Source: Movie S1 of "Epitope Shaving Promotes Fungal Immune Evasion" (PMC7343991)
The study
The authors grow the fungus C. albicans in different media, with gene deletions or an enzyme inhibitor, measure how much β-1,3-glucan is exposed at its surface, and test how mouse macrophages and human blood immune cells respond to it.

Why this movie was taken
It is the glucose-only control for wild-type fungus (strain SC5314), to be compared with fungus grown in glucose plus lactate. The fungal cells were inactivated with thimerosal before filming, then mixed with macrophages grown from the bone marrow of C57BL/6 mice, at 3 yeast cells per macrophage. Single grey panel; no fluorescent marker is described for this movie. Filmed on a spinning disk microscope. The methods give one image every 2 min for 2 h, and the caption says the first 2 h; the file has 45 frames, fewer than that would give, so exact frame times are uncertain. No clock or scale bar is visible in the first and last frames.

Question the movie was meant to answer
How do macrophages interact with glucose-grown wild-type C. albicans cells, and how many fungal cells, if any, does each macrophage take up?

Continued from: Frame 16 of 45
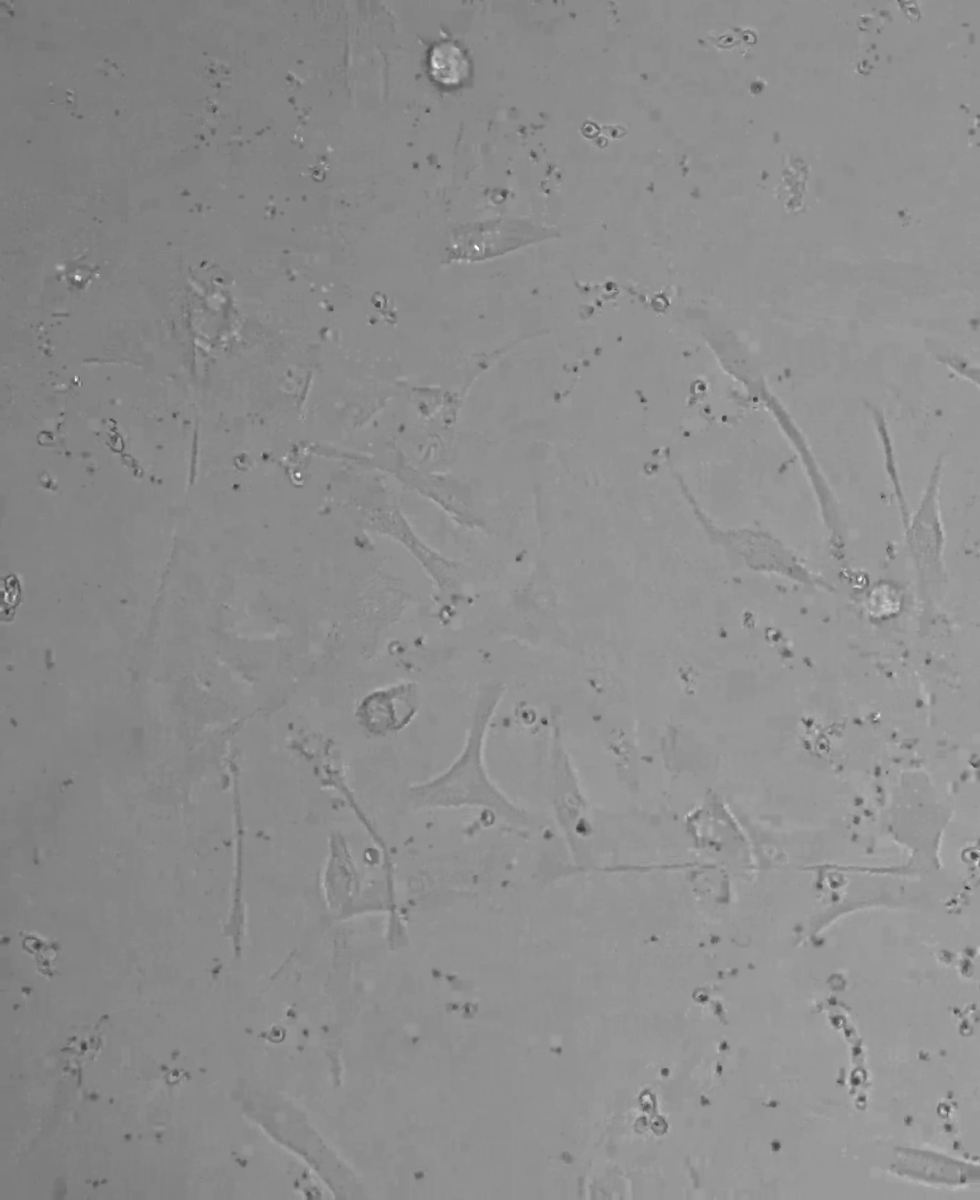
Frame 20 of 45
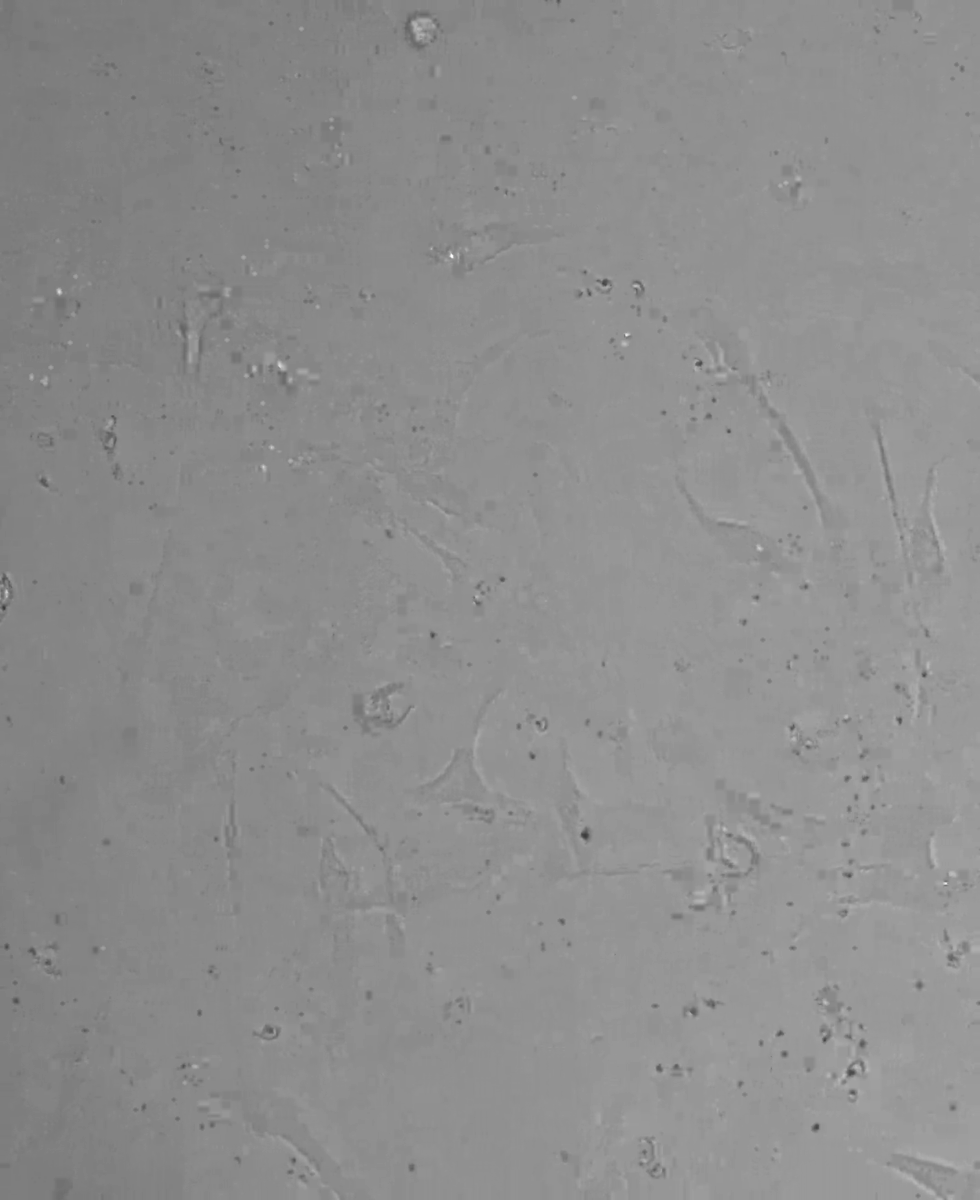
The once-fringed macrophage just above the taut process rounds up. Its irregular, arched outline draws into a compact ring by frame 18 and then stays that way. Loss of adhesion with cortical actomyosin contraction would fit, though injury could look similar. The cell that re-adhered on the process is a different one: it remains below as a small, low-contrast body, so its flattening still stands. The curved macrophage to the right fades along its lower arm, but fine detail is being lost across the whole image, so retraction is uncertain and fainter yeast cannot be counted as eaten.

Uptake remains unproven. One dark body, possibly a yeast, stays fixed against the narrow macrophage at the process's left end while nearby yeast shift, which favours firm attachment or internalisation; it has been there since the film began. At the wedge-shaped macrophage, the bright granules sit at or just beyond the left corner, weakening the case for engulfment there. Bright material also appears across the upper part of the elongated upper-right macrophage, perhaps yeast touching it.

The bright rounded cell at that macrophage's lower end vanishes within one frame, probably by detachment. At upper left, flat granular macrophages gather into bright ridges.

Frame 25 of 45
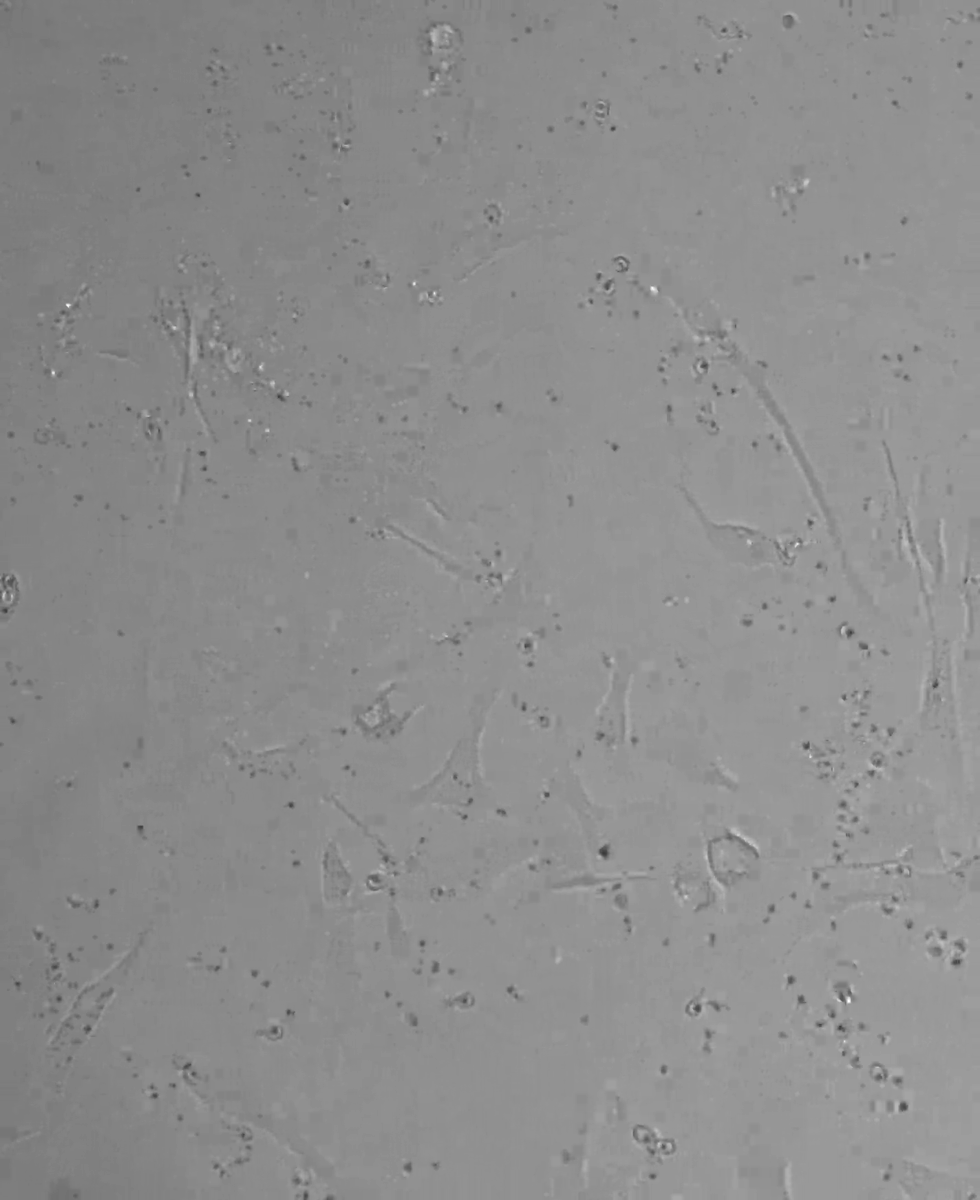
Several macrophages now hold yeast for many frames, while others let them go. A lower-left spindle macrophage, visible from frame 22, carries several dark round bodies within its outline. They are the best candidates yet for multiple uptake, although vesicles or overlying yeast could look alike. A small macrophage below the elongated upper-right one gains a yeast cluster at its right end and keeps it, and the dark body on the narrow macrophage shifts slightly with that cell's lower end. Both favour attachment or uptake.

In the close-up, the rounded macrophage becomes a clear oval pressed against its compact, granular neighbour, the cell that had re-adhered. A dark strand above them, reaching the yeast pile, abruptly shrinks to a stub and leaves the pile behind, consistent with adhesion release under actomyosin tension. A short, thick spindle appears along the taut process, whose fine line becomes hard to see, so I would not call it withdrawn. The elongated upper-right macrophage extends further downward.

At upper left, bright bodies, perhaps yeast or vacuoles lying above focus, collect around the ridged macrophages. Partly restored detail reveals many more yeast, so their earlier fading was not clearance. Yeast again lie distinct at the corner of the thinned wedge-shaped cell, which suggests binding without engulfment.

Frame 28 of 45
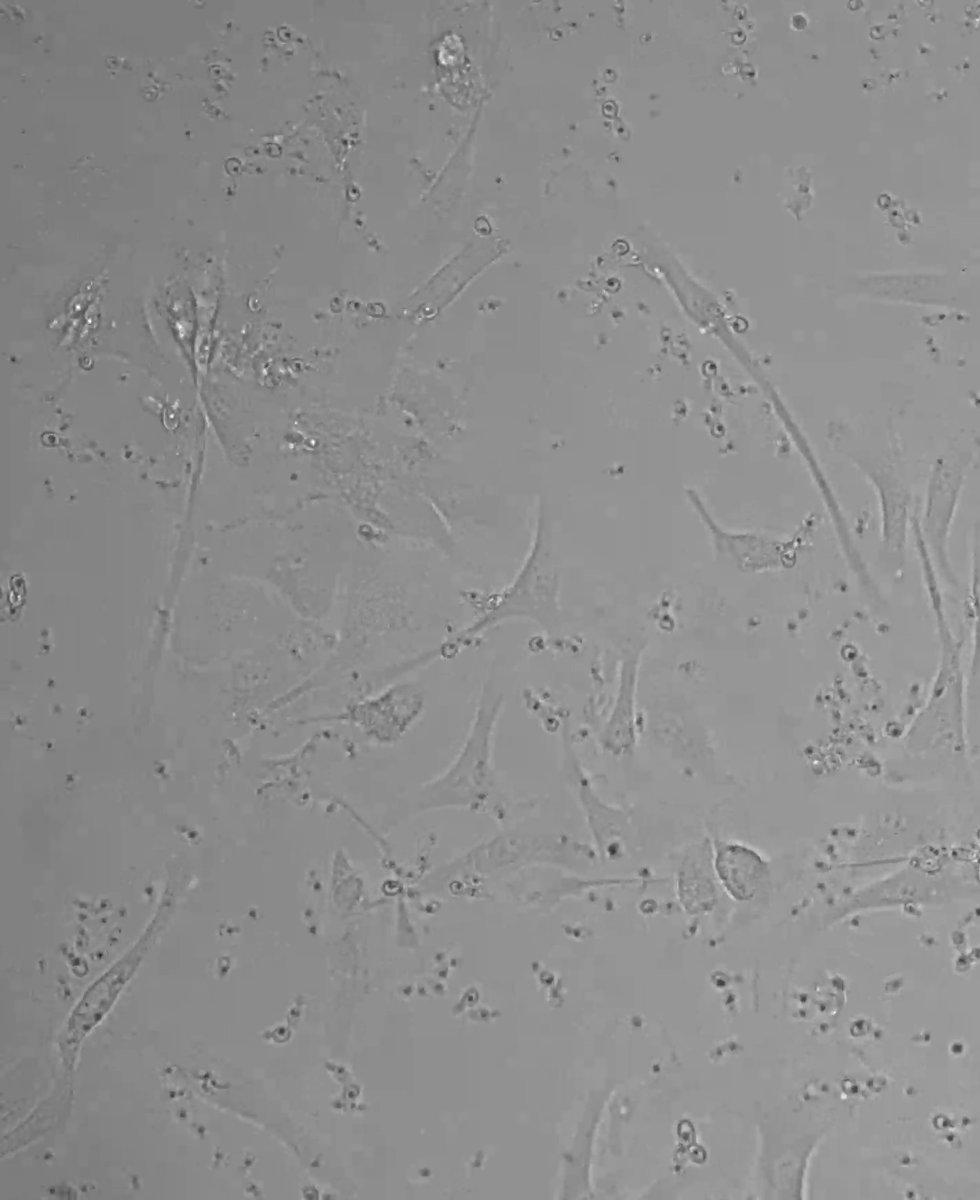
Most macrophages still hold an extended, adherent shape, and the best uptake candidates persist while loose yeast rearrange around them. In the lower-left spindle macrophage, roughly seven to nine dark round bodies stay within the sharpened outline as neighbouring yeast shift. They are about as wide as the dark centres of free yeast. This favours yeast in phagosomes, though vacuoles or firmly attached yeast remain possible. The dark body at the lower end of the narrow macrophage in the close-up also stays put, while yeast just below it change position, again suggesting binding or uptake. The small macrophage below the elongated upper-right one keeps its yeast cluster at the same end, so that contact is firm. By contrast, the large pile at right reshuffles without visibly entering a cell.

The rounded macrophage changes from an angular outline to a smaller body, then a smooth oval, probably through cortical contraction and relaxation. Its granular neighbour flattens and spreads beside it, as expected of firmer adhesion. With image detail restored, the thin process again reaches toward these two cells, so it never withdrew.

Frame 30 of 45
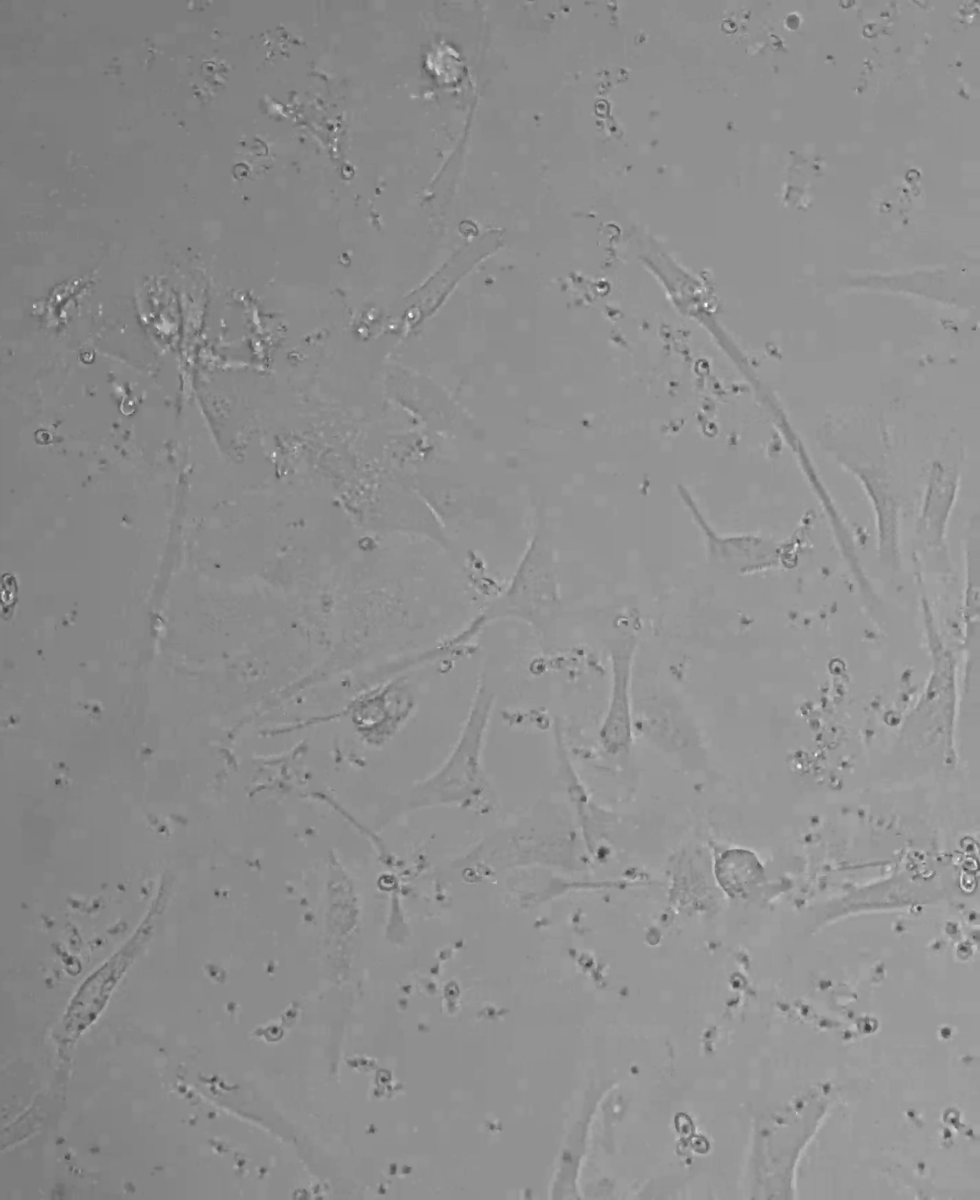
Macrophages are bringing more yeast into contact, and one advances its edge to meet them. Near the bottom right, a row of yeast lies just beyond a macrophage's upper edge in frames 28 and 29. That edge pushes upward, and in frame 30 about four dark bodies lie along or within its margin. Actin-driven protrusion toward the yeast would fit, but the bodies may only overlie the cell. In the close-up, the upper spindle-shaped macrophage keeps its length while a loose yeast pair just off its upper end shifts onto its tip, which may be binding or drift.

The rounded macrophage goes from oval to angular, then to a smaller circle with a short projection, suggesting continuing cortical contraction, while its flat granular neighbour keeps a ragged, spread edge.

The lower-left spindle macrophage still carries its dark bodies, and the one at the narrow macrophage's lower end stays put, so these remain strong uptake candidates. The small macrophage below the elongated upper-right one still holds its yeast cluster. The loose pile at right keeps rearranging outside cells.

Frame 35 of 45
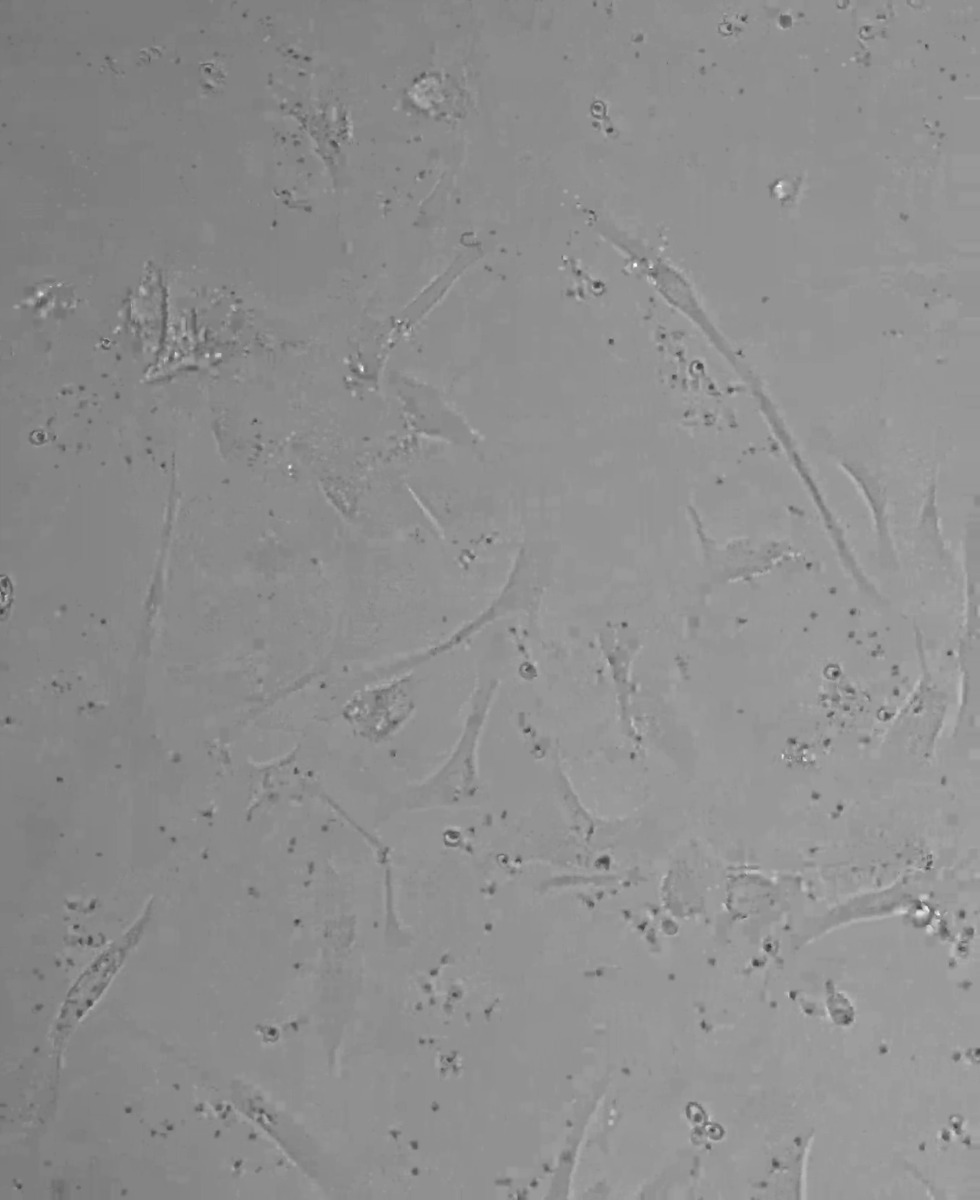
The rounded macrophage in the close-up re-spreads, so its rounding was reversible and probably not death. It stays oval at first, pushes out a foot on its lower side, then flattens within about two frames into a broad, low-contrast sheet, as expected when actin-driven protrusion and new adhesions take over from cortical contraction.

The bottom-right macrophage keeps three or four dark bodies along its margin and carries them with it as its upper edge draws back. Because yeast lay just outside that edge before, this is good evidence of firm binding, and perhaps uptake. The lower-left spindle macrophage still holds its dark bodies, and the small macrophage below the elongated upper-right one keeps its yeast cluster through frame 34.

Below the re-spreading cell, a small cell sharpens among loose yeast and changes shape every frame, first compact, then multi-pronged, finally tailed. It is probably a motile phagocyte. Yeast lie close beside it, yet one neighbour moves away, and no engulfment is visible. Other contacts fail: a ringed yeast at the bend of a thin macrophage process slides off, and the yeast pair at the upper spindle cell's tip ends up just off it, so it was not convincing capture.

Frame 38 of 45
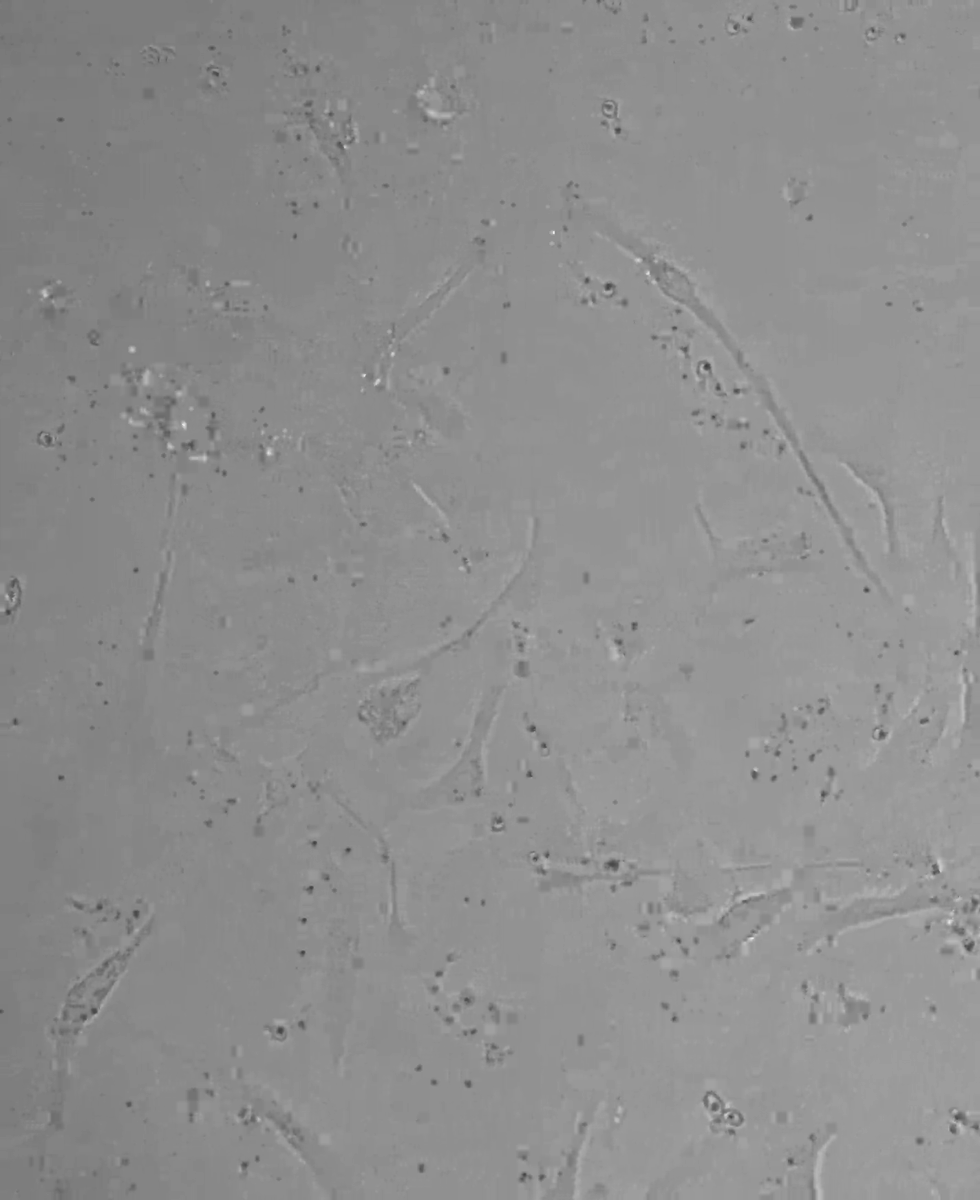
The rounded macrophage in the close-up keeps cycling between contraction and spreading rather than settling. Its sheet-like form draws into a compact ring within one frame, then opens just as fast into an oblique, elongated cell that it still holds, probably as cortical tension gives way to directed protrusion and new adhesion. No yeast visibly enters during this change, so the sheet I described last time was only a passing stage.

The narrow process to its left lengthens toward the flat, granular cell, while the dark body stays against it. That favours stable attachment but does not show that the body is inside. The upper spindle macrophage, with yeast at both ends, nearly disappears except for granular material at its upper end, by retraction or loss of image detail. On the small macrophage below the elongated upper-right one, dark bodies now lie across the cell instead of in one cluster at its end, so it may have drawn some in.

At upper left, the bright mass around the ridged macrophages condenses in the last frame into a smaller granular cluster, displaced toward the long process below it, perhaps by contraction or partial detachment. The lower-left spindle cell and the bottom-right macrophage retain their dark bodies, while the right-hand yeast pile still reshuffles uncaptured.

